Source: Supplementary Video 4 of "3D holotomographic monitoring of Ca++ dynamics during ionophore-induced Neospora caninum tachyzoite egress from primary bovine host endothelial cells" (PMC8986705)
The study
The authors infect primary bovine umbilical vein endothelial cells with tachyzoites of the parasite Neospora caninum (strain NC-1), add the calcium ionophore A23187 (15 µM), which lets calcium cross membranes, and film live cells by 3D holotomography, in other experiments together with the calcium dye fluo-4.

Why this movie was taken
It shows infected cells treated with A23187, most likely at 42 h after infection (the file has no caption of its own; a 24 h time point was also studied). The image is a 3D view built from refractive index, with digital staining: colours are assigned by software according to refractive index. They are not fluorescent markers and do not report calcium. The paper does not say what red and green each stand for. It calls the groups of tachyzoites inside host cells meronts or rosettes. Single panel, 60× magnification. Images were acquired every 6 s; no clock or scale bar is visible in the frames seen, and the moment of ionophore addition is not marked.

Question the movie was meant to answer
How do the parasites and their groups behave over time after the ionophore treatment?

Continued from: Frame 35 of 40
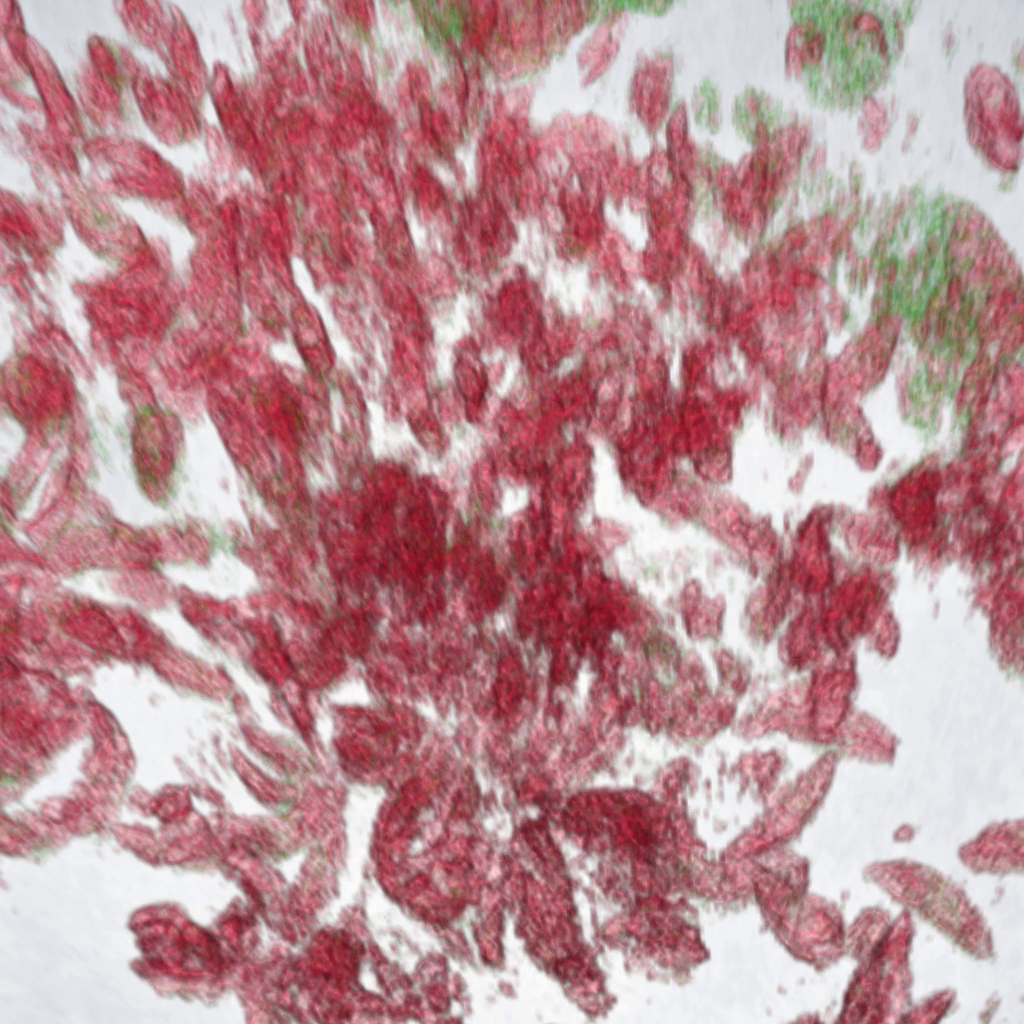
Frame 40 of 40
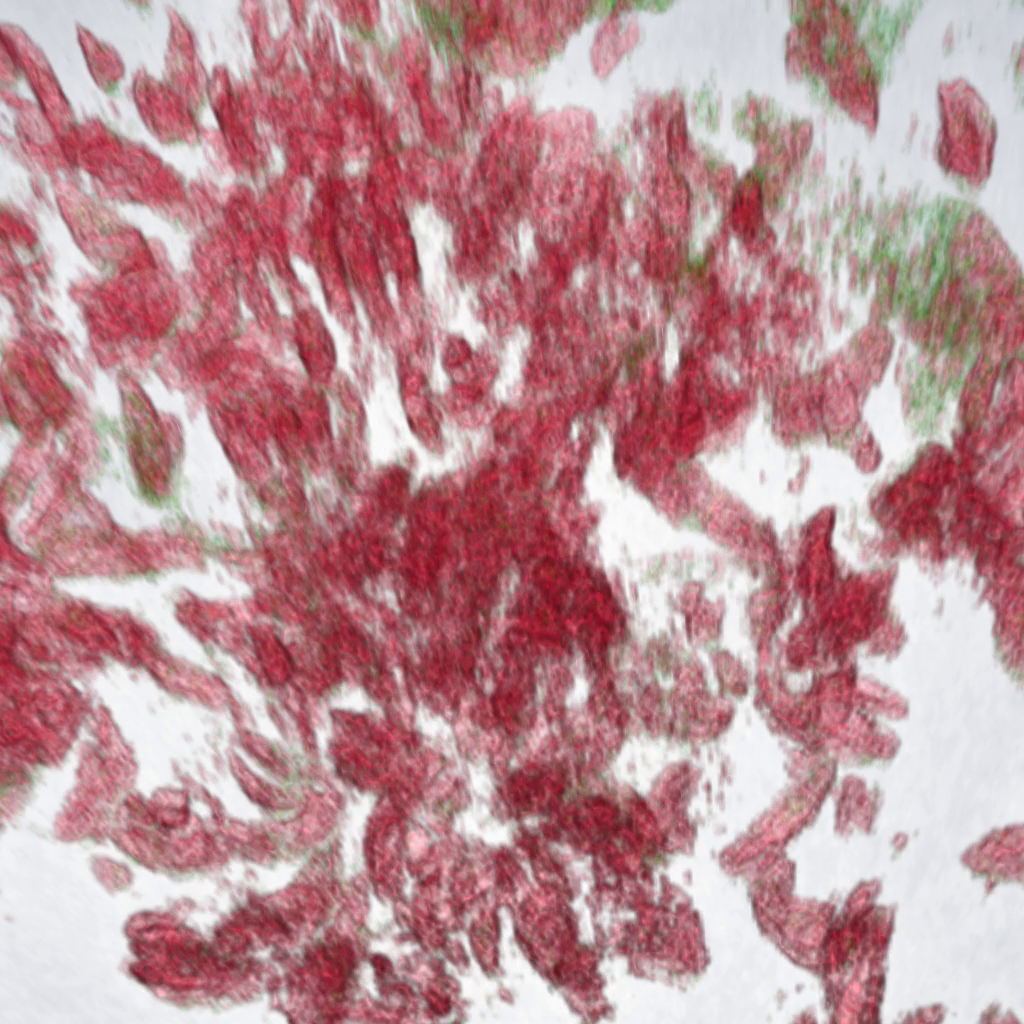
Tachyzoites remain active to the end of the movie, about four minutes in if each frame is one acquisition, but they mostly rearrange near their release sites. The spindle-shaped parasite at lower right, long stationary, vanishes within one step. A tapered tachyzoite simultaneously appears nearby, angled off the right-hand cluster, and is gone in the next. They may be one parasite gliding in a burst, but 6 s sampling cannot prove identity.

Below the core, a coiled parasite opens out, while another bends around the right-hand cluster; an obliquely lying neighbour flexes but holds its place. Motors therefore probably still work, with adhesion or crowding restricting travel. A tapered body also emerges at the upper-right host region, yet nothing shows invasion.

The nucleoli beside the core still hold their arrangement, so that host nucleus remains in place to the end, and the domed neighbouring cell stays dense. The core's gap closes as parasites overlap. Overall, egress was staggered between meronts, then gave way to intermittent motility, while the host cells changed around it; without an untreated control here, its calcium dependence remains inferred.

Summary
Neospora tachyzoites multiply inside a vacuole in the host cell until calcium-dependent signals, known mainly from Toxoplasma, trigger secretion that weakens the surrounding membranes and gliding that drives exit. A23187 should bypass the natural cues by letting calcium into both parasite and host.

Times assume one frame per 6 s acquisition, as the clocks in the companion recordings support, counted from the first frame, because ionophore addition is unmarked. The group at the left edge was already coming apart within about 20 s, while the other large meronts stayed cohesive for about 30 s. The rosette beside the lower central meront broke up between about 36 and 60 s. The upper central, upper-left and lower central meronts then opened close together, mostly between 60 and 84 s. By 114 s nearly every group in view was dispersing. From then to 234 s, freed parasites mostly rearranged near their release sites: some shifted or bent, others held still. Host cells changed too: a neighbouring cell without a visible meront thickened into a dense dome between about 84 and 110 s and stayed so. No entry into a new cell was seen. The membranes and calcium were not visible, so vacuole rupture and its trigger remain inferred.

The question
The movie answers this partly. It shows clearly that cohesive meronts lose their order and release individual tachyzoites: the left-edge group first, then the rosette (frames 7 to 11), the three large meronts around frames 12 to 15, and nearly all by frame 20. Frames 20 to 40 show the later behaviour: intermittent, individual movement and bending, crowding, and little net outward spread. It does not show that the ionophore caused this, because the time of addition is unmarked and the movie contains no untreated comparison. In two companion fluo-4 recordings the dye signal rose, but small vacuoles stayed closed for 20 minutes (ESM 2) whereas larger ones loosened within one to two minutes (ESM 3); if both received ionophore, parasite maturity helps decide who leaves. The movie also cannot separate escape from the vacuole from escape from the host cell, and 6 s sampling in a crowd prevents reliable tracking.

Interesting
1. Meronts opened in sequence over roughly a minute, and in the companion flat view of this field (ESM 4) two meronts apparently in one host cell opened about 20 s apart. Host calcium load alone is then unlikely to set the timing; parasite maturity or vacuole state may. The order is clear, its cause is not. Imaging calcium and a vacuole-membrane marker across many meronts, with uniform perfusion, would separate these.

2. Intact meronts contained two refractive-index classes, but dispersed tachyzoites were almost all in one, and the shift had begun in the upper-left meront by frame 11. In the flat view that meront did not brighten until it opened, and the sparse tachyzoites of the first rosette did not brighten when dispersed, so overlap, orientation or rendering is a likelier cause than a gain in parasite density. Quantitative refractive index in single parasites, with a vehicle control, would test it.

3. An obliquely lying tachyzoite beside the right-hand cluster appears to hold its place from frame 20 to 40, about two minutes, while others move. It may be anchored, or sustained calcium may have stalled it. I have moderate confidence in its persistence, and its identity is unproven. Faster tracking with ionophore washout or altered adhesion would help.

4. In the flat view, host nuclei beside the meronts became sharply outlined around the time of opening, the one by the first rosette within about two frames. That fits host membranes becoming permeable around egress, as proposed for Toxoplasma (PMC9113570), but ionophore acting on the host could do the same. A membrane-impermeant dye, with motility-blocked parasites, would tell.

